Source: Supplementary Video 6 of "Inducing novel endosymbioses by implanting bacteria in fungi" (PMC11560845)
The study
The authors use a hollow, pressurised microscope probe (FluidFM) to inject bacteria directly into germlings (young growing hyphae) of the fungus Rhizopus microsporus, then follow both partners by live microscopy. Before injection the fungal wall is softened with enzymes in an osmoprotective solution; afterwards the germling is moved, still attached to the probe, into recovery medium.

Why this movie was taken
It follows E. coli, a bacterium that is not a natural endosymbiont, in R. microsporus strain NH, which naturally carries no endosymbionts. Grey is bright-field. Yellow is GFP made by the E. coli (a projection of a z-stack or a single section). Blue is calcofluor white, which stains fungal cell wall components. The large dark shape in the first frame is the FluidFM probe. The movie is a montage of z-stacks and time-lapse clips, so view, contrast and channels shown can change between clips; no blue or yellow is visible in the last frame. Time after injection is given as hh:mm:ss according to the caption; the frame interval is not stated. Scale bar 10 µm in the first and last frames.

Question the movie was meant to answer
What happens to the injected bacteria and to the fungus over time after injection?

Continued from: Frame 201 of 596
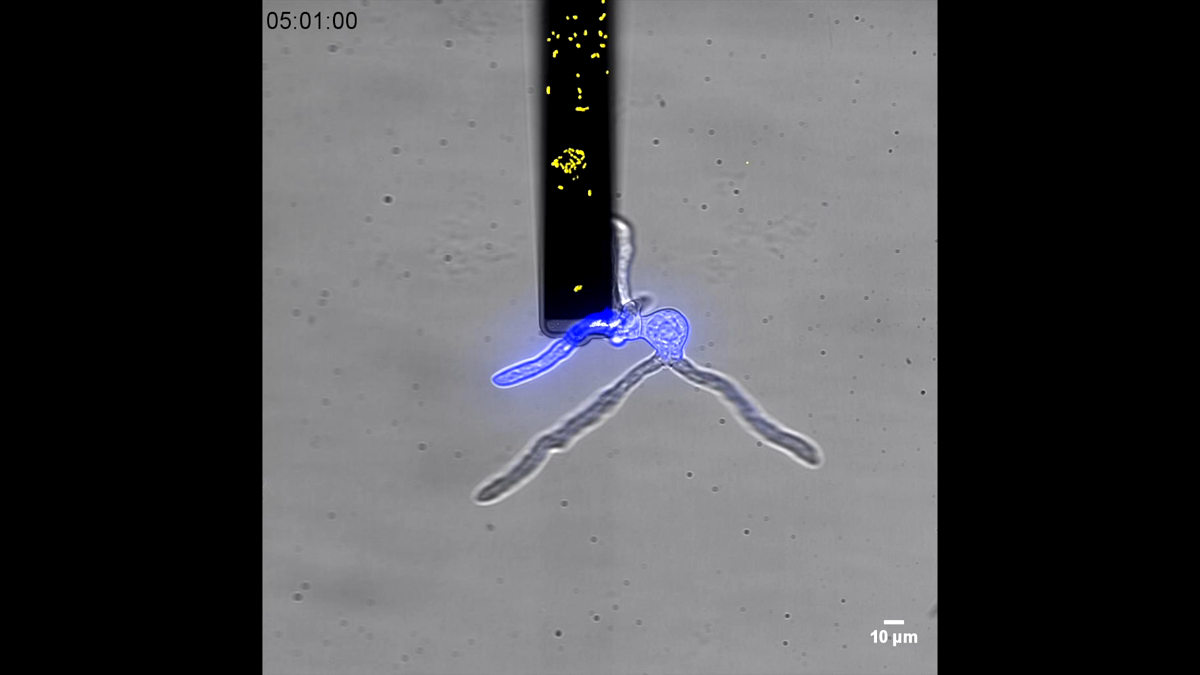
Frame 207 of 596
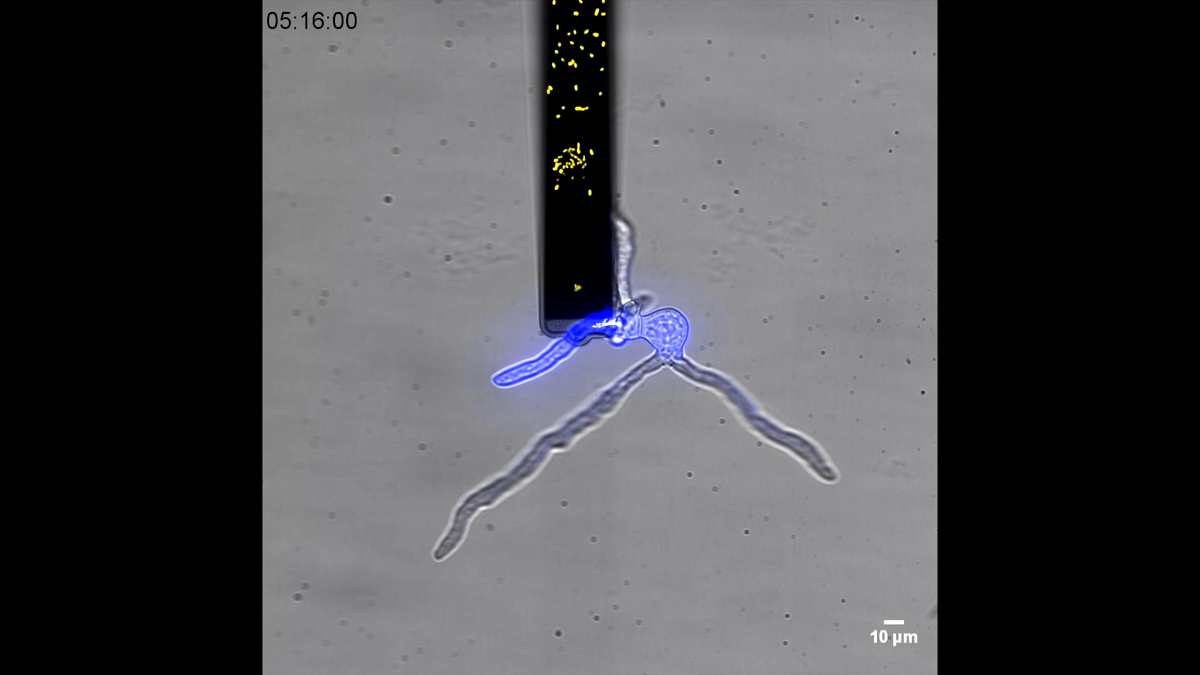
Among the tips that can be seen, the germling now favours one leading hypha. That tip advances about 33 µm in 15 minutes, roughly 2.2 µm per minute, while its partner gains only about 12 µm. Both draw on the same spore, so the faster tip probably receives more vesicles and cytoplasm, although bends or growth out of the focal plane could hide some of the partner's extension. The leader's newest stretch is slimmer and curves before straightening, perhaps because it is extending faster than it widens. The neck hypha now ends at the probe's edge and may be growing beneath it. The old tube's own hypha is also largely hidden there, but its calcofluor outline can be traced farther along the edge, so wall is being stained and probably added there too.

The E. coli remain in the old tube as a cluster about 15 µm long, rearranged but not clearly more numerous, lying against the band at the neck. No GFP appears in the spore or neck hyphae. In the probe, the bacteria shift, their dense clump loosens, and more are visible higher in the channel; division or drift into view could explain this. The spore's contents also keep rearranging, so hosting the bacteria has not visibly slowed the fungus.

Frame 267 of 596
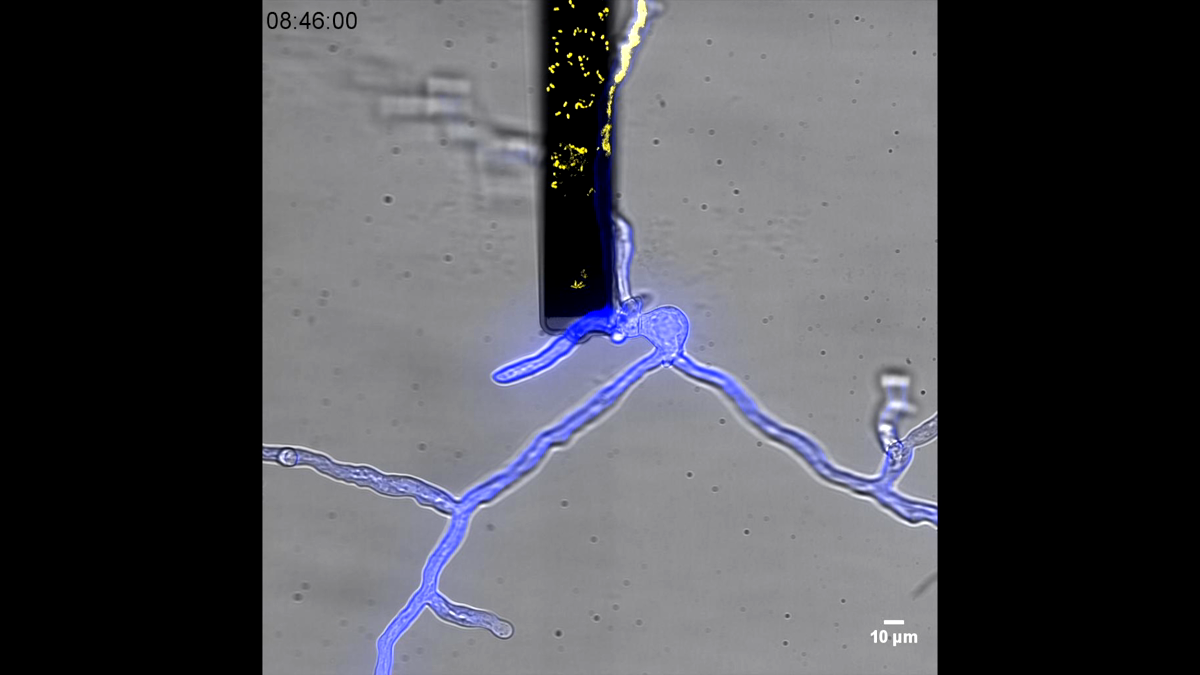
The E. coli have left the old germ tube by the hypha that this tube itself produced, and are carried toward its tip while multiplying. That hypha's front emerges from the probe's edge by 5 h 46 min. GFP reaches its base at about 6 h, while some bacteria line up along the calcofluor band at the neck without crossing it. The old tube is clear by 7 h 01 min. The band therefore probably is a septum, and the bacteria took the only exit on their side.

The column's front then advances about 50 µm and its rear about 23 µm in half an hour. Bulk flow toward the growing tip is the likeliest carrier, as reported for another implanted bacterium in this species (PMC12663227). The column lengthens from about 34 to 58 µm between 7 h 01 and 7 h 31 min, and its GFP area doubles in about 45 minutes, so division rather than stretching probably explains most of it.

The rest of the fungus thrives without visible GFP. A hypha appears beyond the probe's far side, probably the neck hypha after passing beneath it, and both spore hyphae branch, one branch passing 100 µm. Calcofluor now labels older stretches of new wall.

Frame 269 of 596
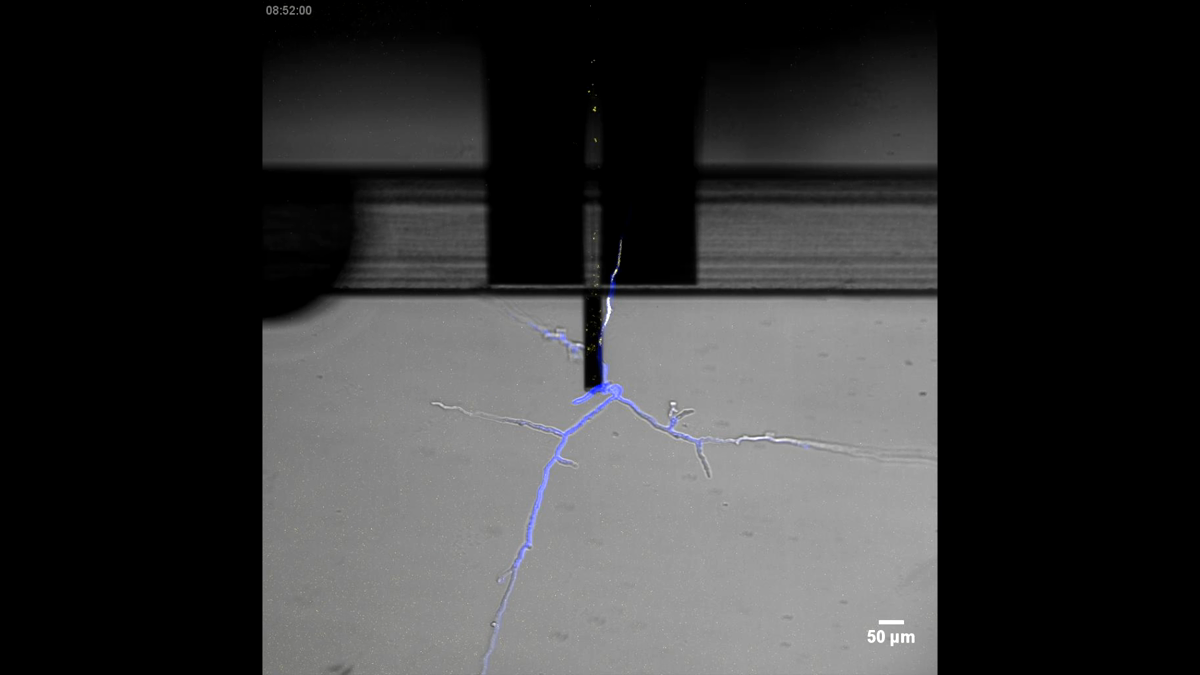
The wider view suggests that the E. coli have become a large but confined population: they occupy one hypha, while the rest of the young mycelium grows without visible GFP. The bacterial column spans about 200 µm, against 57 µm at 7 h 31 min. That is close to the doubling time of roughly 50 minutes estimated earlier, so division probably continues. However, the column is now uneven, with a dense mass, a stretch of about 30 µm with little GFP, then a thinner leading stream, so flow has probably also spread the cells.

Faint calcofluor continues some 50 µm beyond the leading bacteria, so they seem to trail the tip, although the probe's holder could hide dim cells there.

Both spore hyphae now extend more than 500 µm, with several branches, and one side branch reaches about 250 µm. The fungus is therefore outgrowing its passengers. The six-minute interval itself shows little: the column's rear remains about 90 µm from the spore.

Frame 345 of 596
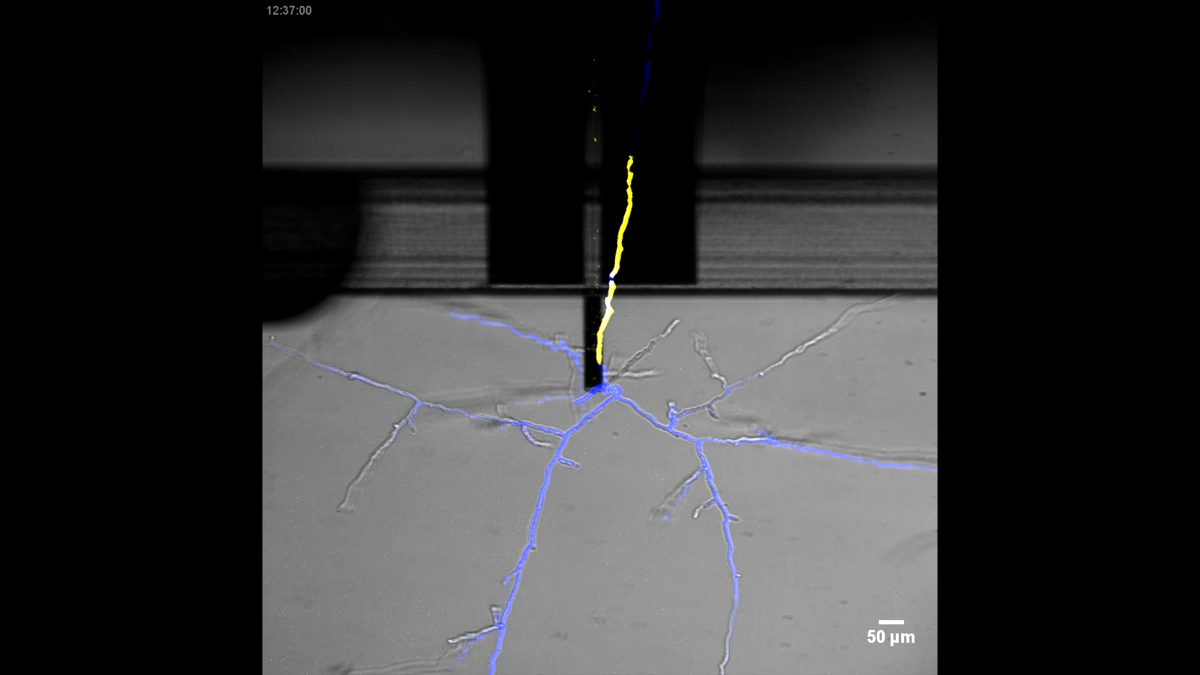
The E. coli have gone from riding along the hypha to filling one stretch of it, after their transport reversed and then stopped. The leading bacteria advance about 115 µm in the first 30 minutes and a further 35 to 60 µm in each of the next two quarter-hours. After 09:52 they move back some 65 µm within half an hour, while the rear also shifts about 25 µm toward the old tube. Both ends then stay nearly fixed, some 400 µm apart and about 60 µm short of the spore. Between them the gaps close and the GFP thickens into a nearly continuous column. Dimmer bacteria in the probe do not brighten likewise, so division is likelier than imaging gain.

The whole column slid backward, so the cytoplasm around it probably reversed, perhaps after pressure changed toward the tip, and flow then failed. Septa at both ends would explain the sharp limits, but crowding could also jam it; no cross-wall is resolved at either end. A small calcofluor-positive gap midway may be another.

Calcofluor reveals hypha well beyond the column. Elsewhere the fungus branches vigorously, including new hyphae near the spore, all without visible GFP.

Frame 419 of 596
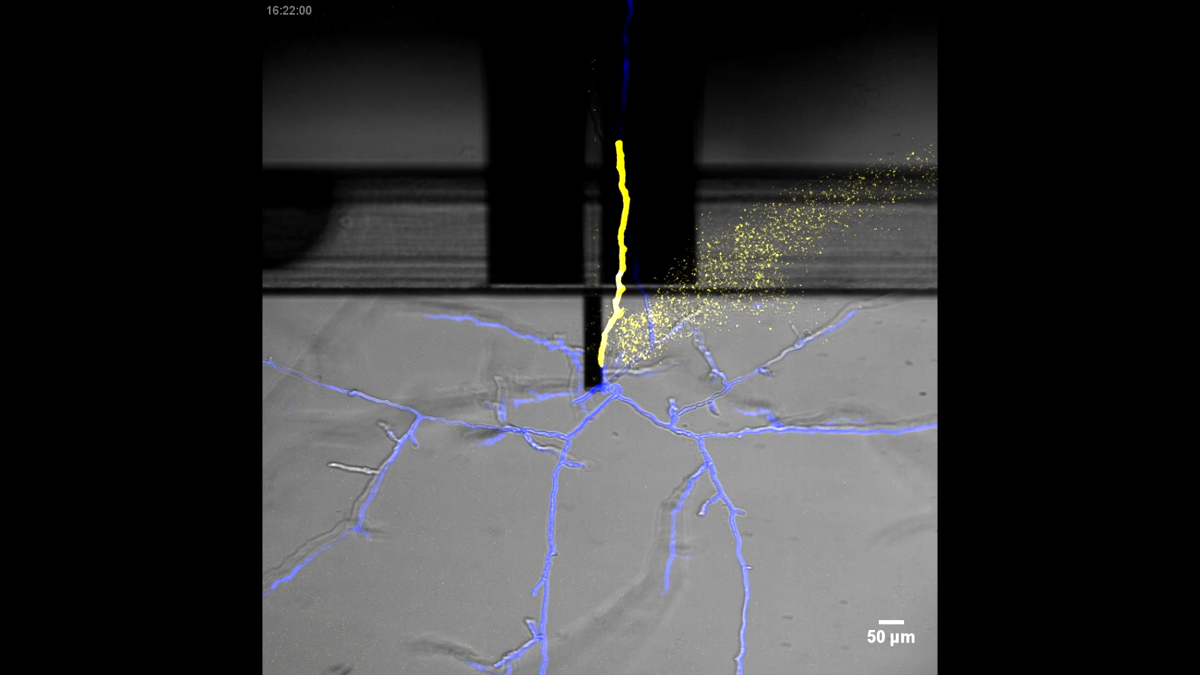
The infected hypha has probably burst, releasing E. coli into the medium. Until 14:37 the bacteria only pack it tighter: GFP closes the midway gap, so no lasting cross-wall lay there, and the column thickens. Its far limit creeps just 25 µm or so, while the hypha bends and a small bulge sharpens near the probe. At 14:52 a dense, rounded patch of separate cells lies beside that bulge where none was visible 15 minutes before. Multiplication in a closed compartment probably strained the wall, perhaps at a weak branch point; the probe's aperture is a less likely source.

The released cells spread one way, past 700 µm by 16:22, which suits drift in a current. The initial patch thins by 15:52, but a fresh dense patch lies at the same place at 16:07, so release is probably repeated rather than a single burst. The column stays full, so the breach is small, or tightly packed bacteria cannot drain.

Elsewhere the fungus keeps growing, with two branches gaining roughly 150 to 220 µm. Damage therefore stays local, strengthening the case for septa sealing off the infected stretch, though none is resolved here.

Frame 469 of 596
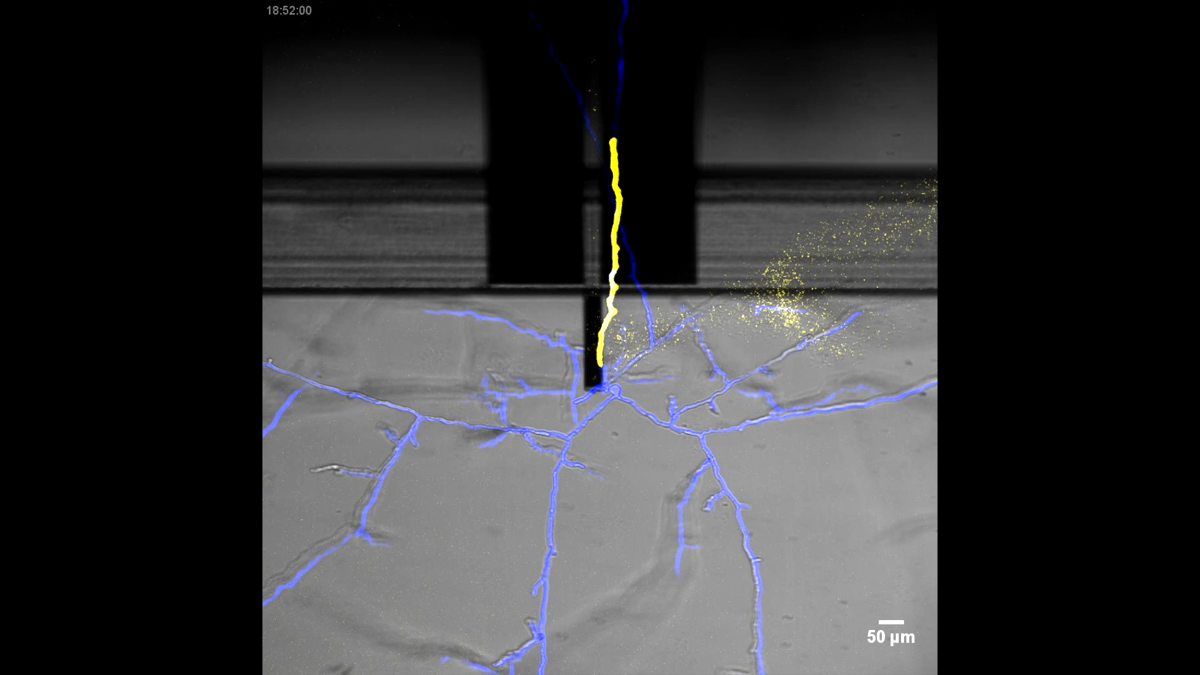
The breached hypha is probably still venting E. coli in pulses. Free bacteria beside the breach thicken at 16:37 and again around 17:07 to 17:22, thin by 17:52, gather again at 18:22 and are sparse half an hour later. Division may rebuild pressure until packed cells are pushed out and the opening jams again, although a changing current could alter the cloud too. The column keeps its length of roughly 450 µm and its dense GFP, so internal multiplication probably offsets the loss.

Outside, the cloud grows until about 17:22 and then thins overall, so dispersal comes to outpace supply and any growth. One patch persists around a calcofluor-labelled hypha while bacteria upstream decline, suggesting adhesion or trapping there; no GFP fills that hypha.

The fungus grows unevenly. Several tips barely move, perhaps from nutrient limitation, while a hypha crossing above the probe is revealed over roughly 500 µm. Its calcofluor-labelled end moves farther out over successive time points, which favours growth, though staining may lag behind the tip. The rest of the mycelium remains free of visible internal GFP, so the infection stays local.

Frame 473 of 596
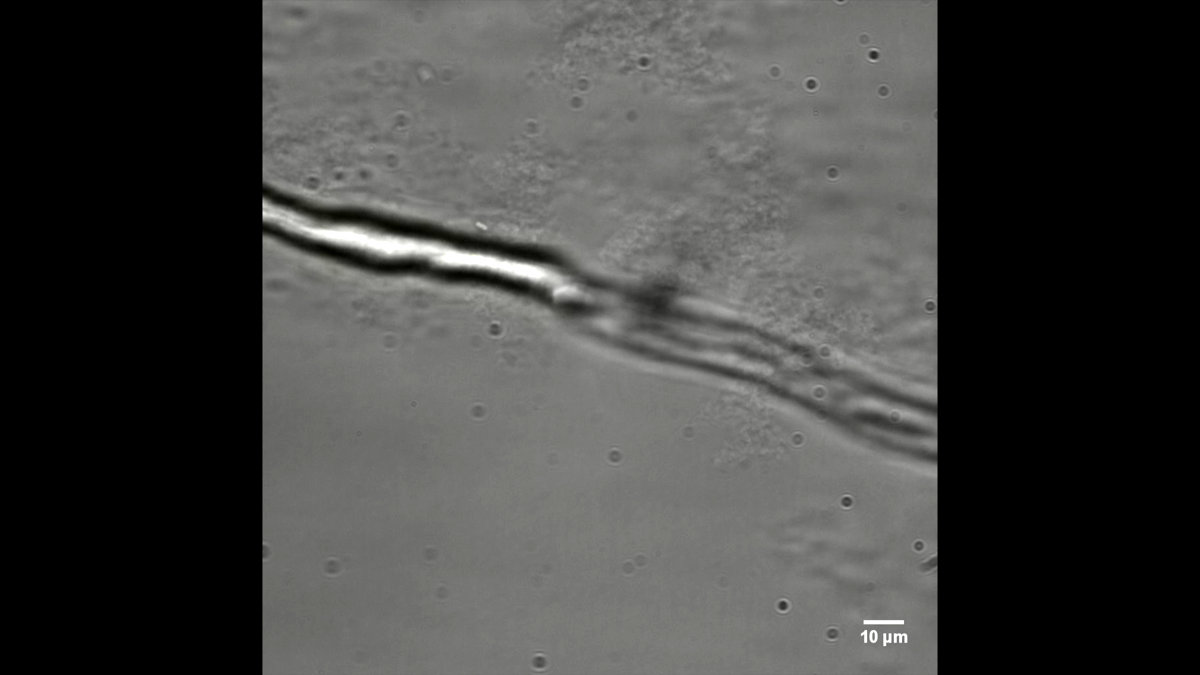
The movie now cuts to a close bright-field view of one hypha. No clock is shown, so nothing here can be read as a change since 18:52, and that earlier view had itself stayed still.

The hypha appears to have two different states along its length. A strongly refractile stretch, roughly 10 µm wide, ends abruptly at a small bright knob, and beyond it the hypha shows low-contrast, lengthwise bands. This could be where dense contents, perhaps packed E. coli, meet an emptied or collapsed stretch, with the knob as a plug, septum or breach. However, a hypha tilting out of focus could look similar, and no cross-wall is resolved.

Fine granular patches lie around it. They are probably released bacteria or spilled cytoplasm, and one bright rod beside the hypha, about 2–3 µm long, has the size of E. coli. Without visible GFP, neither its identity nor the bacterial content of the hypha can be confirmed.

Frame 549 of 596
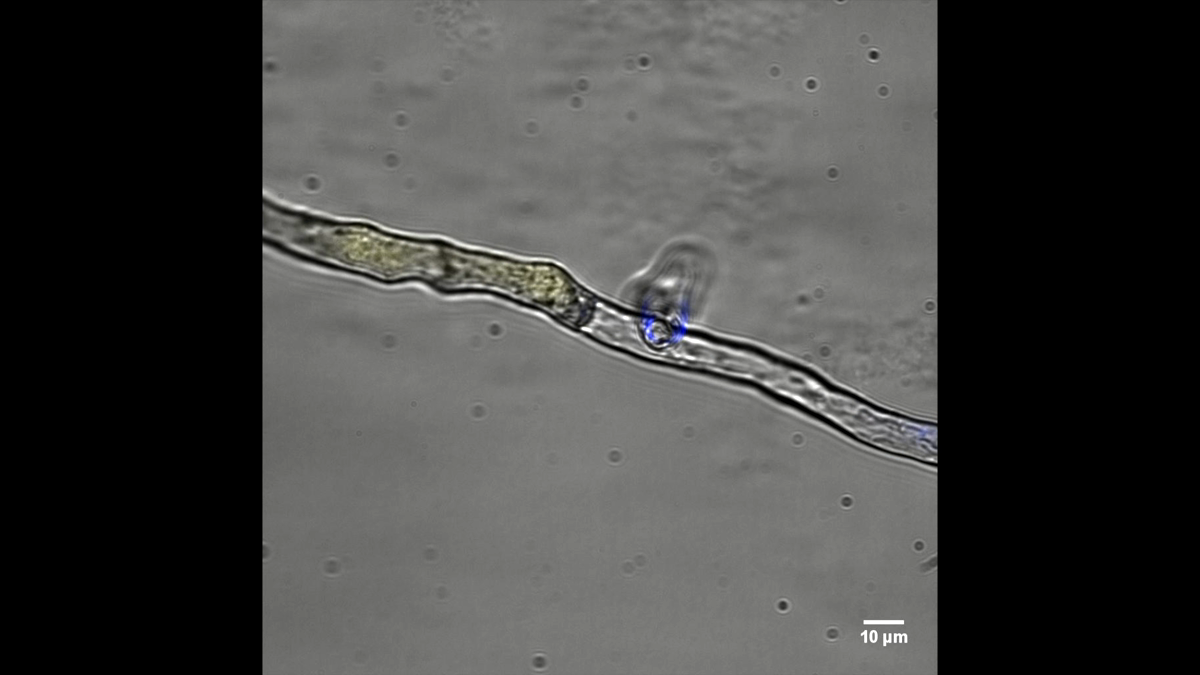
The infected compartment ends at a cross-wall, so the fungus has probably sealed the E. coli off with a septum. This is one pass of focus through a largely unchanged hypha, so the rise and fall of GFP is not bacterial growth and death. In mid-plane, densely packed bacteria fill the hypha right up to a narrow calcofluor-positive band, and no GFP appears beyond it. That directly supports the end walls I could only infer for the bacterial column, although a wall-like plug is possible and the other end lies out of view. Septa enclosing injected E. coli have been described as common in this species (PMC12663227).

Beyond the band, the hypha keeps its width and has a calcofluor-stained wall and structured contents, so my suggestion that it was emptied or collapsed now looks wrong. About 20 µm further on, a bright calcofluor ring probably marks the base of a side branch rising out of focus.

Midway along the infected part, a notch and dark line could be a fold or a partial septum; GFP lies on both sides, so it has not kept bacteria out.

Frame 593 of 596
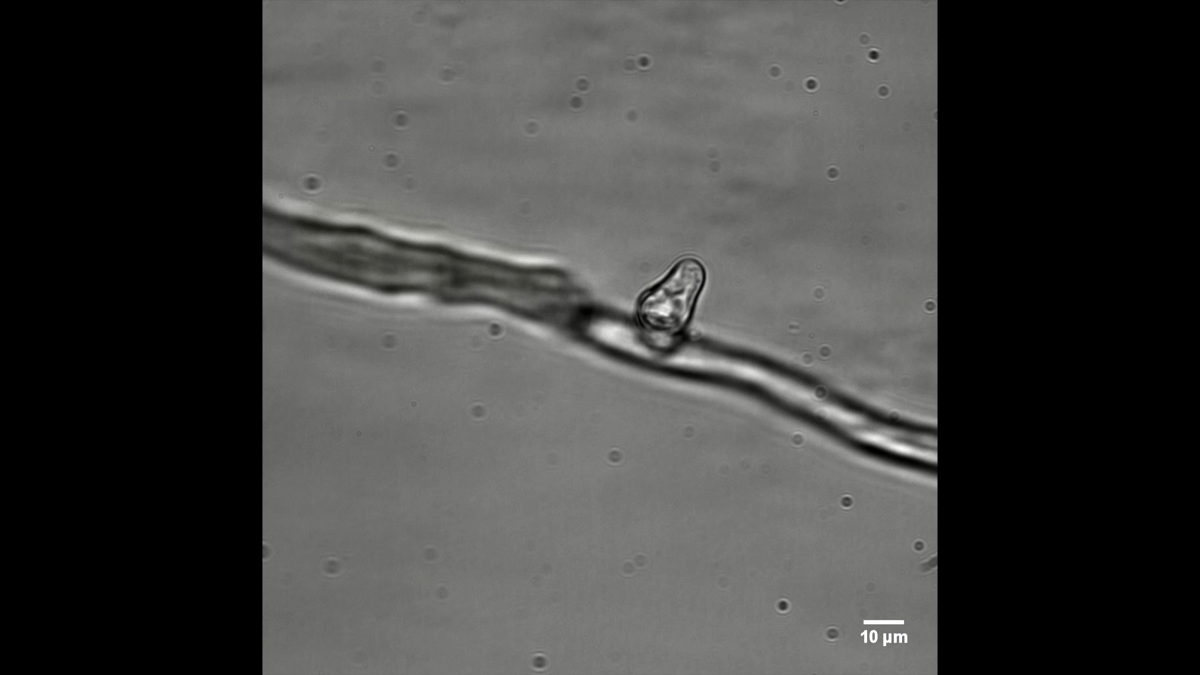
The fungus has a short side branch, apparently free of E. coli, just beyond the cross-wall, which suggests that this compartment stayed alive and able to grow for at least some time. This is still the same pass of focus, now above the main hypha, so the fading GFP is not bacterial death. The body I took for a side branch comes into sharp view: a walled outgrowth about 20 µm long, broad at its base and rounded at its tip, with structured contents and no visible GFP. Calcofluor is strong at its base and absent from the tip even in focus. That fits newer wall added at the apex after staining, although uneven dye or weak signal is possible.

The infected compartment stays dark and diffuse while its neighbour looks bright, so the two probably differ in contents, with packed bacteria scattering light. Nothing shows whether the branch was still growing, or whether it formed before or after the septum.

